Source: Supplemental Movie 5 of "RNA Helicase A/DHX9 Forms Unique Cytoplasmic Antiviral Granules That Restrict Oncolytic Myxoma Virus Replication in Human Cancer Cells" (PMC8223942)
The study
Myxoma virus is a rabbit poxvirus being developed as an oncolytic virus. The authors ask what DHX9, a mostly nuclear helicase, does during infection of human cancer cell lines, using imaging, siRNA knockdown and virus titration.

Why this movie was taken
It belongs to a set comparing infection without siRNA and after each of four individual DHX9 siRNAs. Human 786-0 renal carcinoma cells were transfected with one DHX9 siRNA (by file order #4; the file label says X3, so the siRNA number is unsure). After 48 h they were infected with vMyx-GFP at low dose (MOI 0.01) for 1 h, then given fresh medium. Grey is the transmitted-light view of the cell layer; green is GFP made by the virus from a synthetic early/late poxvirus promoter, marking infected cells. Single field, Evos microscope, live imaging from about 24 h after infection; 25 frames. Frame interval and scale are not given.

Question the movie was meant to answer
In cells given DHX9 siRNA, how do the number, position and brightness of virus-expressing (green) cells change over time, if at all?

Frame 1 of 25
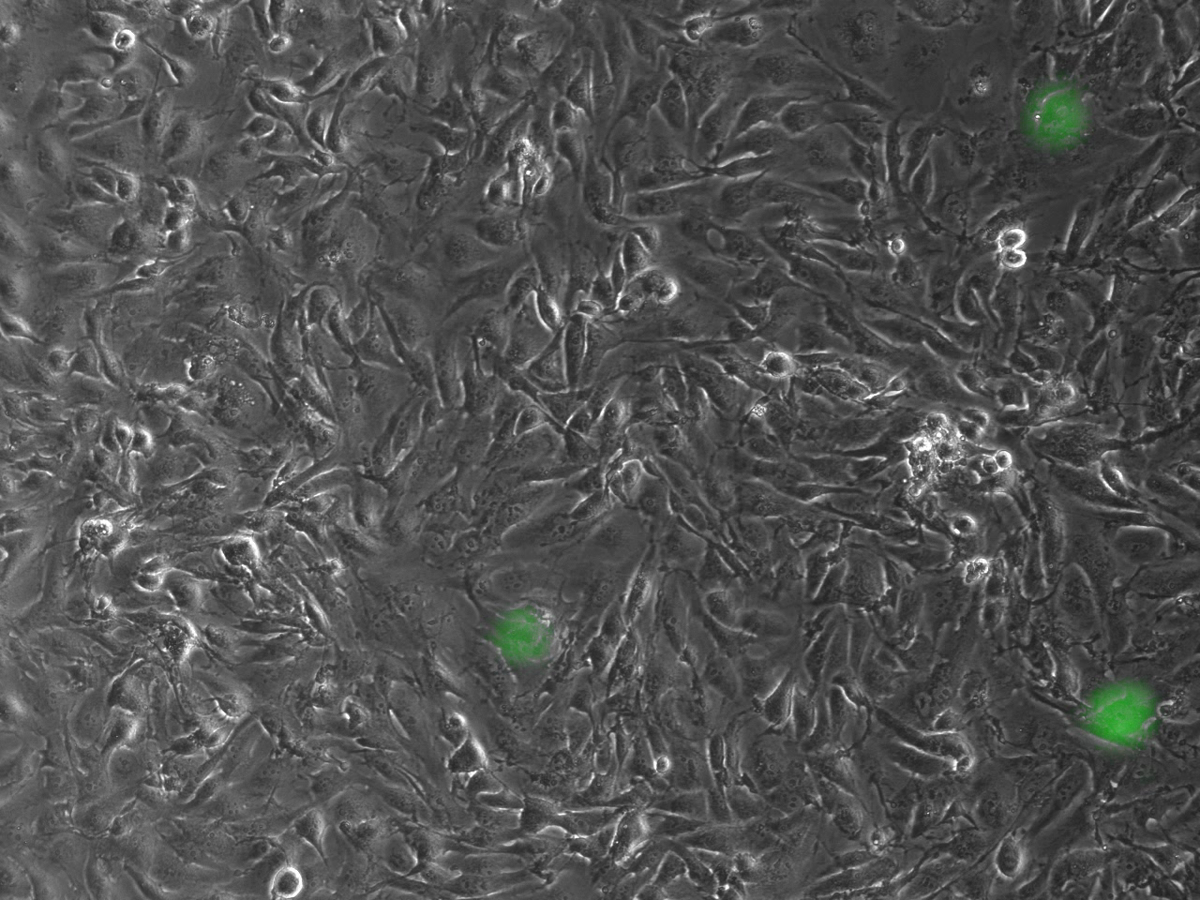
These are human renal carcinoma cells in a nearly confluent layer, depleted of the RNA helicase DHX9 (knockdown is not visible here) and exposed about a day earlier to very little myxoma virus. Poxviruses replicate in the cytoplasm with their own transcription machinery: early genes are expressed from the incoming core, then genome replication permits late genes and virion assembly, and progeny can pass to neighbours. DHX9 is mostly nuclear but binds RNA and takes part in RNA processing and innate sensing, so its loss could help or hinder the virus. Because few cells were infected at first, new GFP-positive cells around the first ones would suggest spread, while brightening within a cell would mean more viral gene expression.

Infection is now sparse. Only three separate GFP foci stand out among hundreds of spindle-shaped or flattened cells, roughly what a low dose without wide spread would give. The focus at lower right is brightest, so viral expression is probably further along or stronger there. The early/late promoter cannot show whether late genes are on, and the blurred glow hides whether each focus is one cell or a few. Rounded cells and granular clumps lack GFP, so they may be dividing, loosely attached or dying from transfection or crowding rather than infection.

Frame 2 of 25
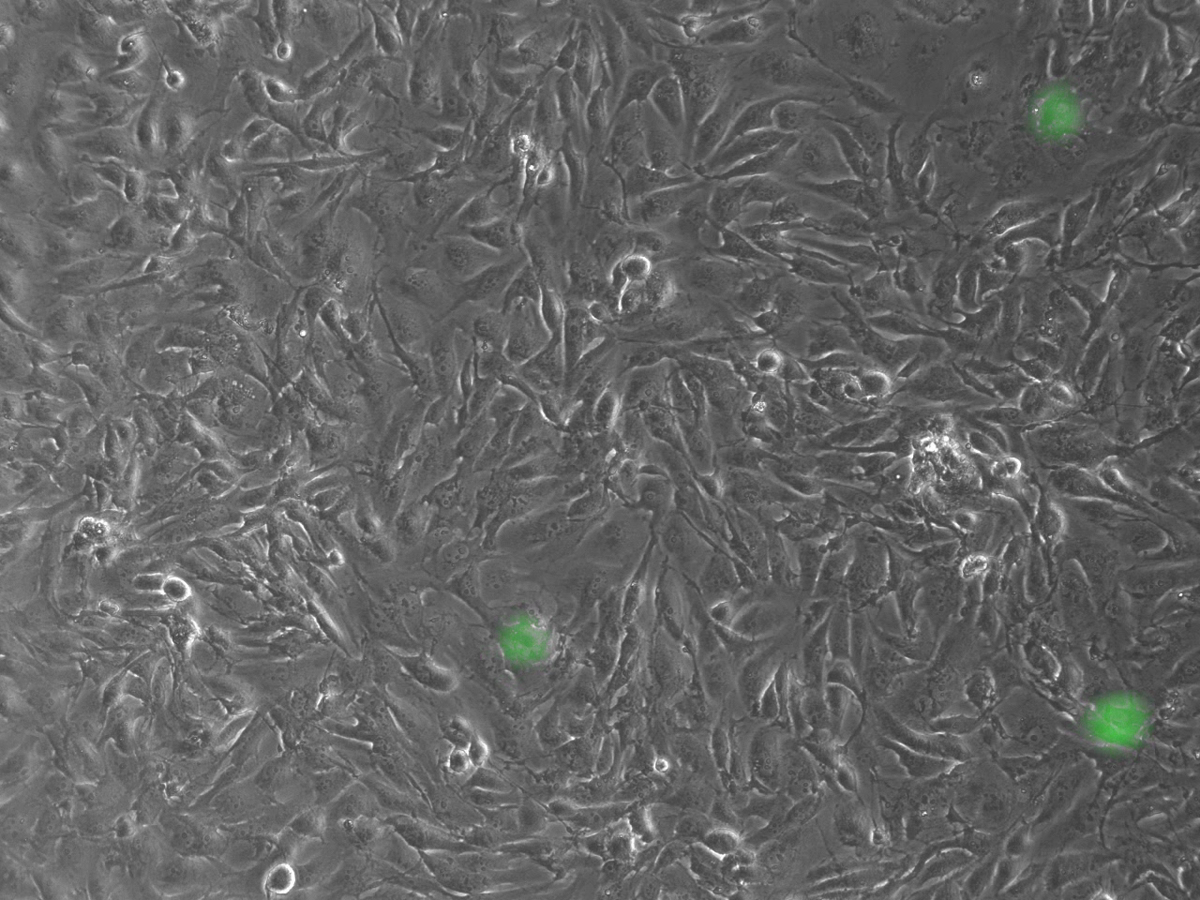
The virus has not visibly moved into new cells over this interval: the same three GFP foci persist in nearly the same places, and no neighbour shows detectable GFP. Their brightness order is unchanged. Their outlines are slightly tighter, but focus also shifted, so this need not mean the infected cells shrank or expression fell. Because the fluorescence is still blurred, dim cells beside the foci could be hidden. Any progeny passed to neighbours has not yet produced detectable GFP, though one interval is too short to call the infection confined.

The uninfected layer, by contrast, is active. Many spindle-shaped cells have shifted or changed shape, and the rounded pair below the upper-right focus is gone from its place, probably daughter cells that flattened back into the layer after division, although detachment is possible. Several round cells beside the large granular clump are also no longer rounded there, while the clump itself remains GFP-negative, consistent with dead or dying cells. The knockdown has therefore left most cells attached and motile.

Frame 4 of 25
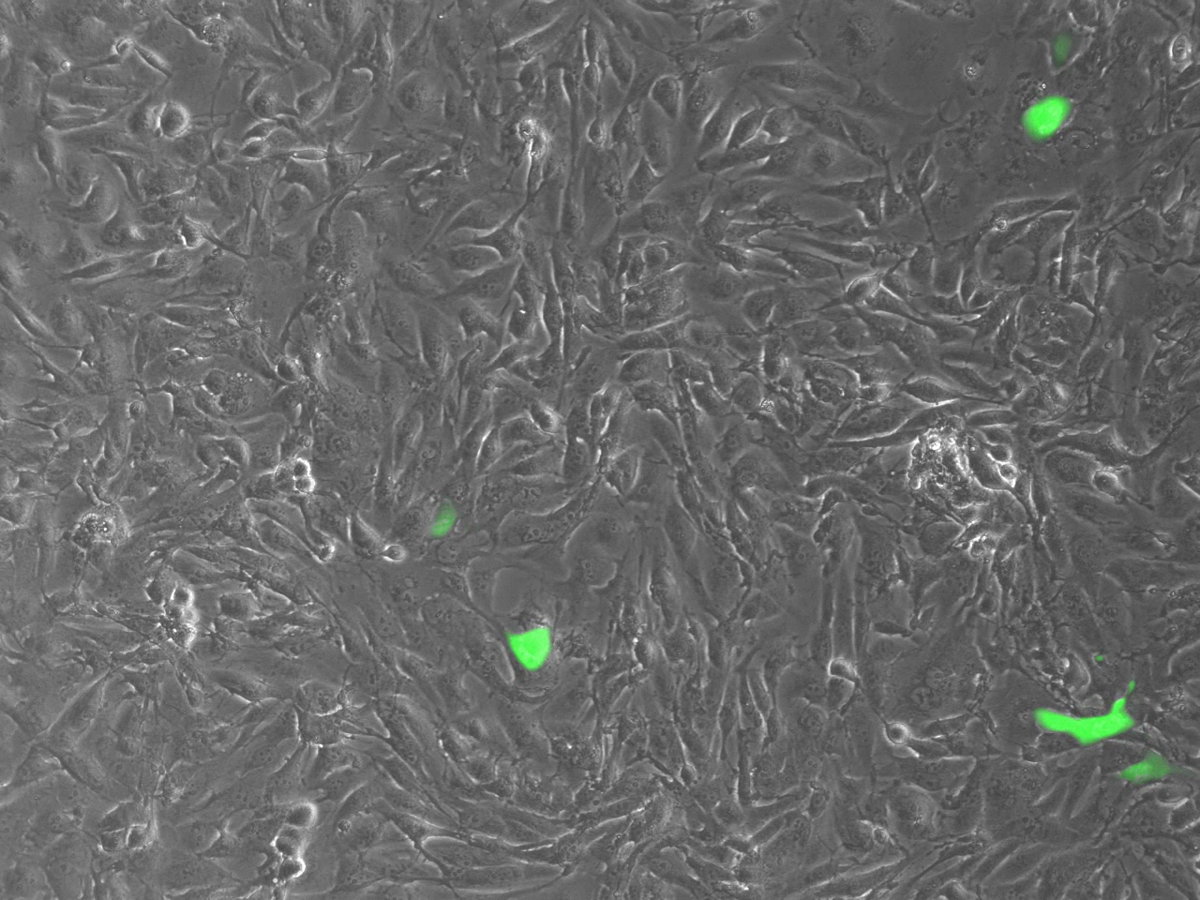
The virus now shows in six cells. Each of the three foci resolves into a single strongly GFP-positive cell, and each has a dimmer positive cell nearby: almost adjacent at lower right, a short gap away at upper right, and several cell widths away at the centre. This pairing fits progeny virus reaching neighbours and starting gene expression there, but cells infected by the original inoculum and expressing late or weakly would look similar. Sharper GFP focus explains much of the abrupt gain in brightness and outline, so the dim cells may have been positive, but hidden by blur, from the start.

The upper-right and central dim cells brighten further once focus is sharp, so viral protein is probably accumulating in them. The bright lower-right cell stays spread and draws one end into a thin process. A small GFP-positive speck lies in the layer just beyond it, probably a fragment of an infected cell. The strongly expressing cells thus remain attached, and the surrounding layer keeps moving without obvious loss.

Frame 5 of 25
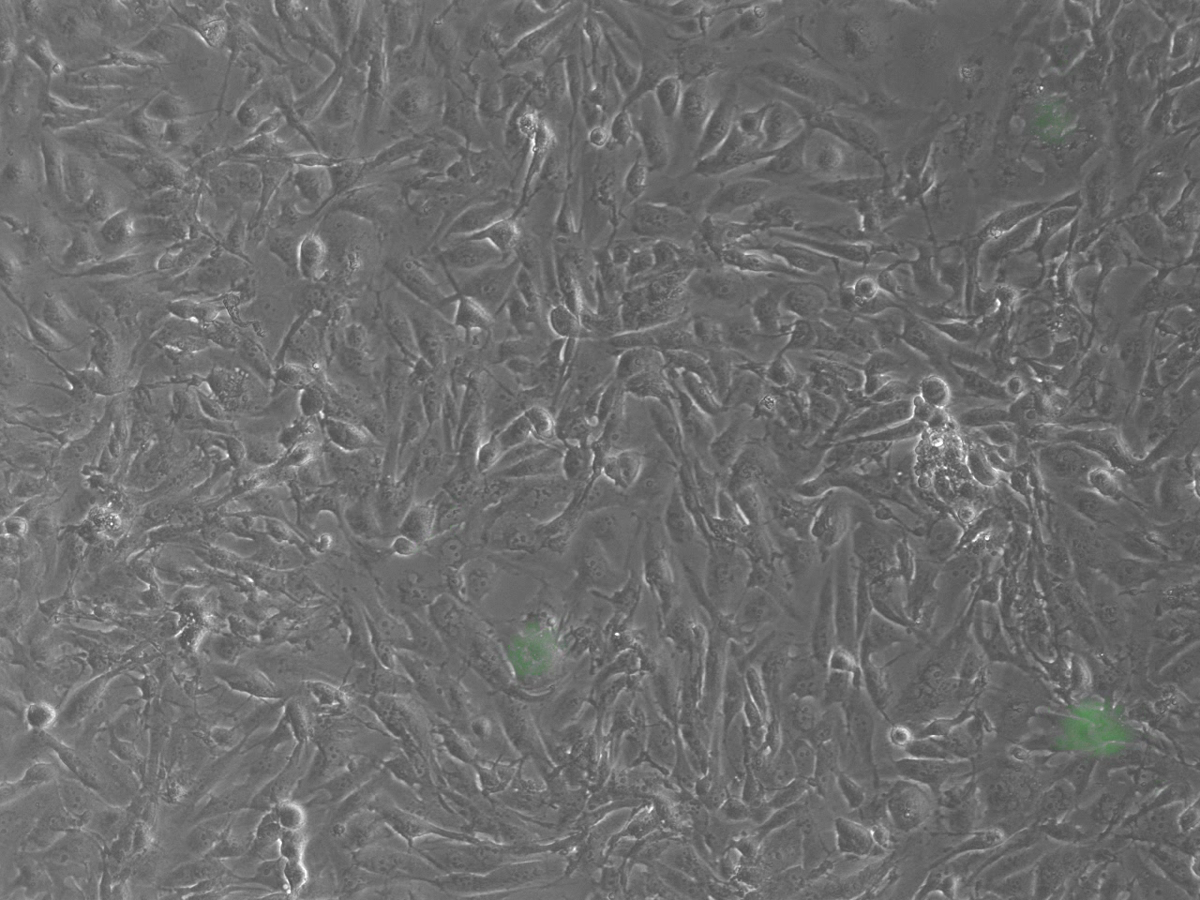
The infection has probably not retreated. The three strongly infected cells are still GFP-positive in the same places, but their signal is now a faint blur because GFP focus was lost while the cell layer stayed fairly sharp. Stable GFP would not be expected to vanish from all six cells at once, so the three dim neighbours, now undetectable, are most likely hidden rather than cleared of virus. Because focus can change brightness this much, the earlier inference that viral protein was accumulating in the dim cells should be held loosely.

The GFP-negative layer keeps turning over. Rounded cells and pairs on the left are no longer rounded there, while new ones have rounded up elsewhere, including a large smooth cell at the edge of the granular clump. Such rounding probably includes mitosis, though detaching or dying cells could look alike. The clump persists without detectable GFP, and no gap has opened around the infected cells, so the virus is not yet visibly destroying the layer.

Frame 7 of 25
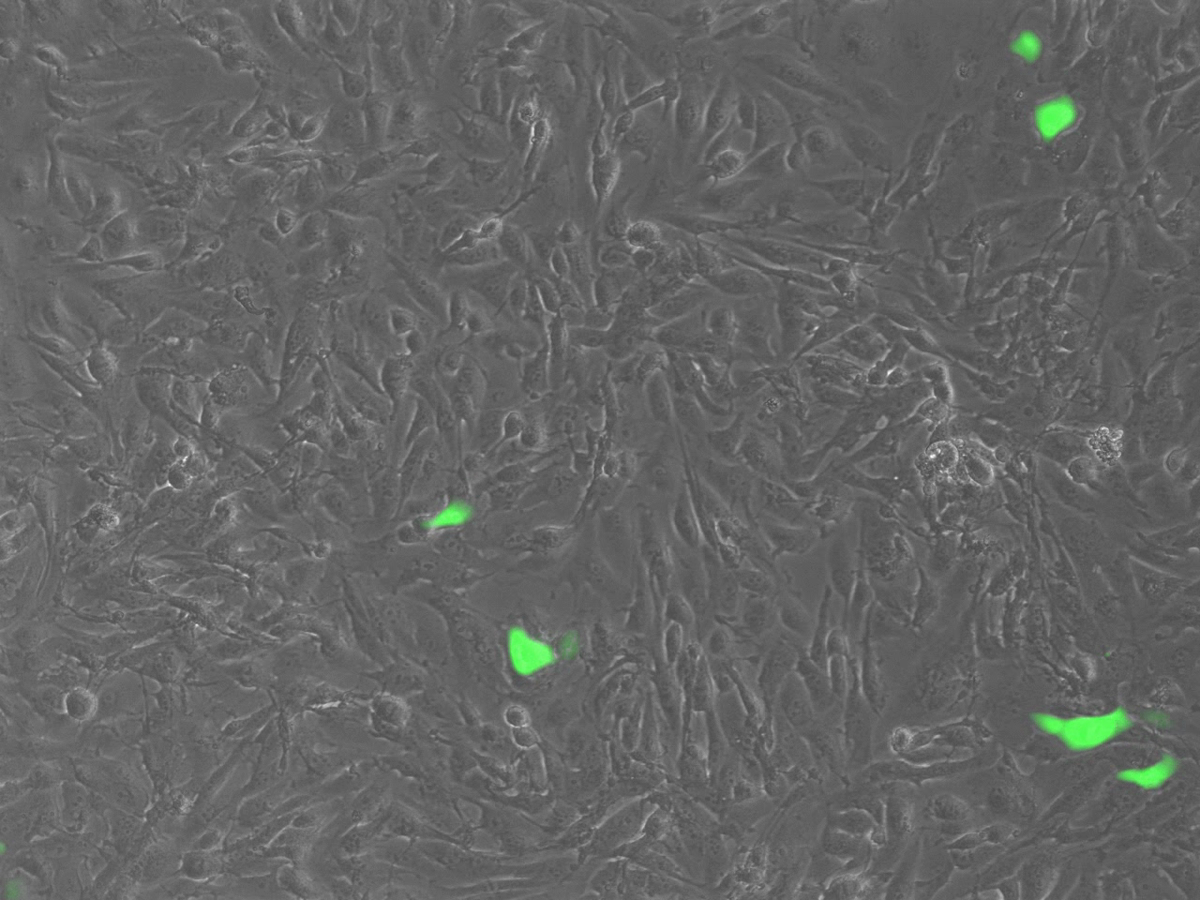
The virus is now probably starting expression in a new set of cells, mostly beside those already infected. All six earlier GFP-positive cells are back, confirming that their apparent loss was defocus. The three once-dim neighbours now shine much closer to their bright partners, which supports viral protein accumulating in them after all. Faint GFP then appears in a cell touching the central bright cell and in another just beyond the lower-right one, both undetectable shortly before in similarly sharp fluorescence. That order and closeness fit short-range transfer of progeny followed by early expression, although slow starters from the inoculum remain possible. Weak signal at the lower-left edge could be new infection or a cell entering the field.

The infected cells stay attached but remodel: the lower-right cell loses a small GFP-positive knob, perhaps a retracted bleb, and the upper-right neighbour becomes more compact. A GFP-negative cell near the clump turns granular, so it is probably dying without detectable viral expression.

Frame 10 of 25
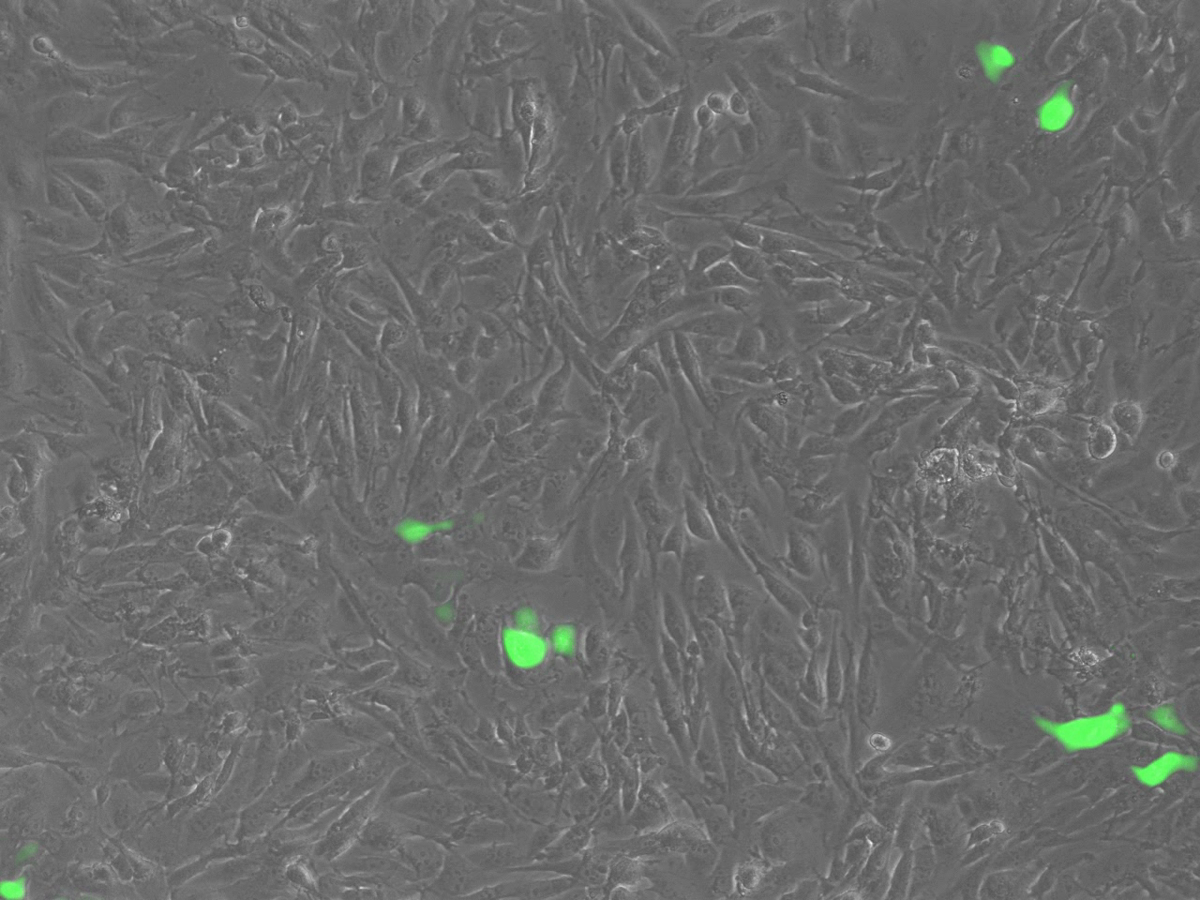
Viral expression is both strengthening in recently infected cells and reaching new ones, almost all beside existing foci. The faint cells next to the central and lower-right bright cells brighten steadily from frame to frame, as expected if each is building up viral protein. GFP then appears in a cell on another side of the central bright cell, and later, very faintly, in spots between it and the elongated infected cell and just behind that cell. This clustering strengthens the case for local transfer of progeny, though the donor is uncertain. At lower left the weak signal resolves into two positive cells. The one at the corner brightens largely in place, so rising expression is likelier than entry, whereas the dimmer one appears as a signal at the very edge vanishes and may have crept into view. A third, very faint patch shows there once and then almost disappears, so it is not yet a sure infection.

Infection has not stopped movement: the elongated cell extends a front, shifts its body by about half a cell length and trails a thin tail, moving past the central focus rather than away from it. Movement like this could carry virus to new neighbours, but uninfected cells move too. The central and upper-right bright cells round up somewhat, possibly early cytopathic change, yet neither detaches. The upper-right pair gains no positive neighbour, so spread is uneven.

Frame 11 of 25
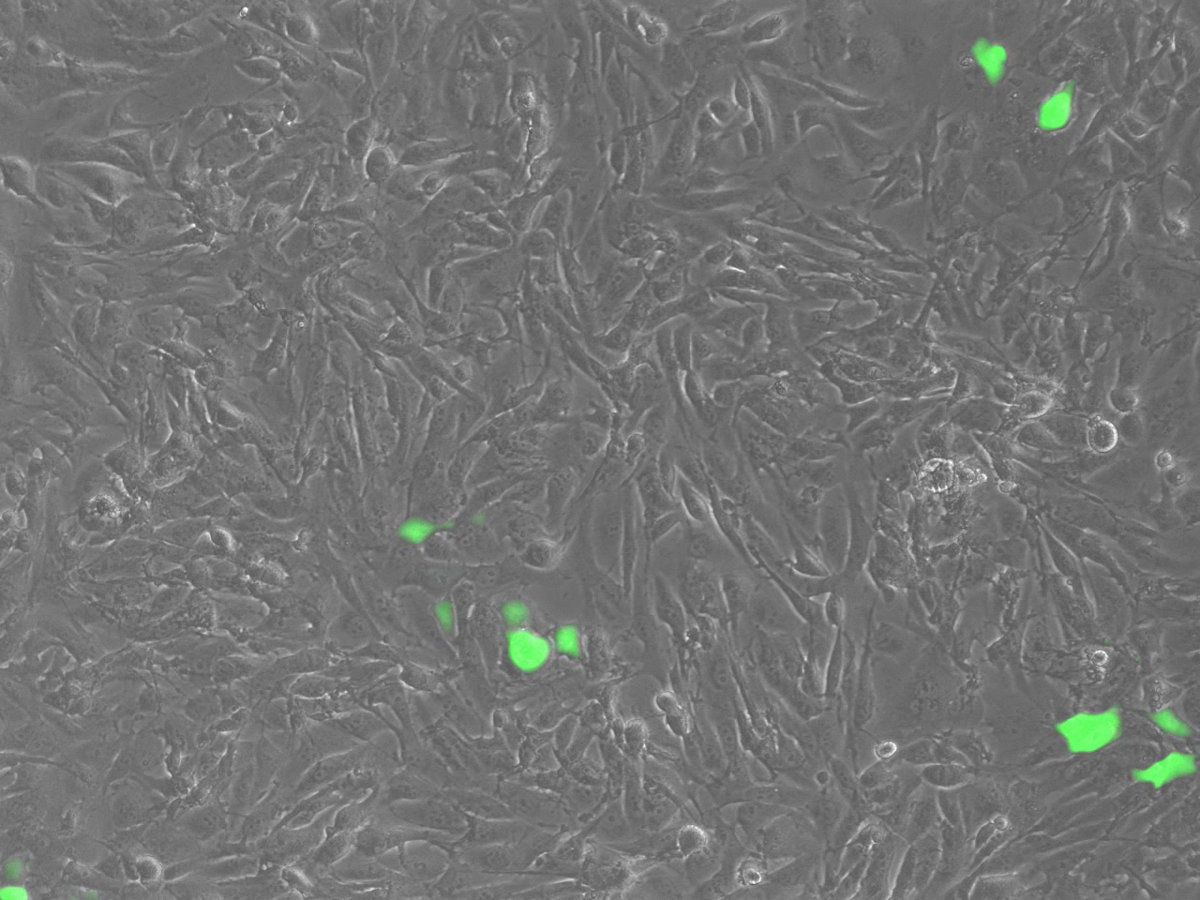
Viral expression continues to build in the youngest positive cells, while the longest-infected ones change shape. The faint spot between the central bright cell and the elongated infected cell becomes a brighter, cell-like streak, so it was probably a cell just starting viral expression. The spot behind the elongated cell gains only slightly. The very faint patch beside the lower-left pair, glimpsed two frames earlier, is back, which makes a new infection there likelier, but the upper-right pair still has no detectable positive neighbour.

The bright lower-right cell draws in its pointed process and opposite knob and becomes a compact polygon, and the central bright cell is nearly spherical. Poxviruses are known to reorganise the host cytoskeleton and adhesion, so this may be cytopathic contraction, although ordinary retraction during movement could look similar. Both cells stay strongly GFP-positive and in place, with no sign of lysis.

Just above the lower-right focus, a granular cell condenses into small round bodies, probably dying, without clear GFP of its own.

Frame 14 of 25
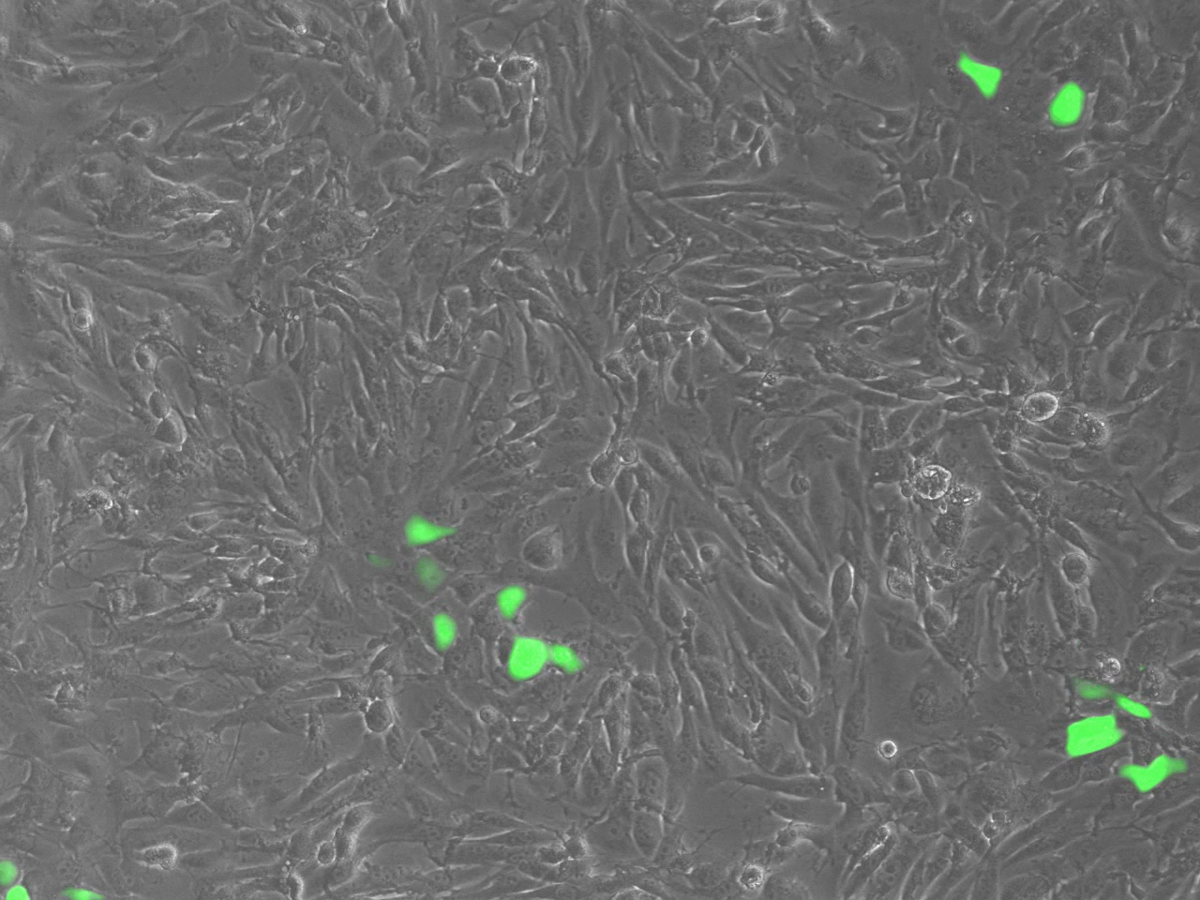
Viral expression is still spreading by short steps, with the new GFP-positive cells next to existing ones. In the central group, the faint trace between the elongated cell and its streak-shaped neighbour brightens into a cell, and a second, barely positive patch lies beside it, either a process of that cell or another one starting expression. At lower right, a dim patch emerges abruptly against the bright cell. It is more likely the advancing front of the narrow infected cell, which one frame earlier reached a thin process to this spot, than a newly infected cell. The faint patch at lower left is now plainly positive, supporting new infection, and brings the positive cells to about fourteen. The upper-right pair still has no positive neighbour.

The spot behind the elongated cell has vanished, so it was probably part of the cell's retracting tail rather than a new infection.

The central bright cell regains corners after rounding, and an upper-right cell draws out into a wedge. Their contraction is therefore at least partly reversible, weakening the cytopathic reading. Below the clump, a GFP-negative cell rounds and then flattens, possibly dividing.

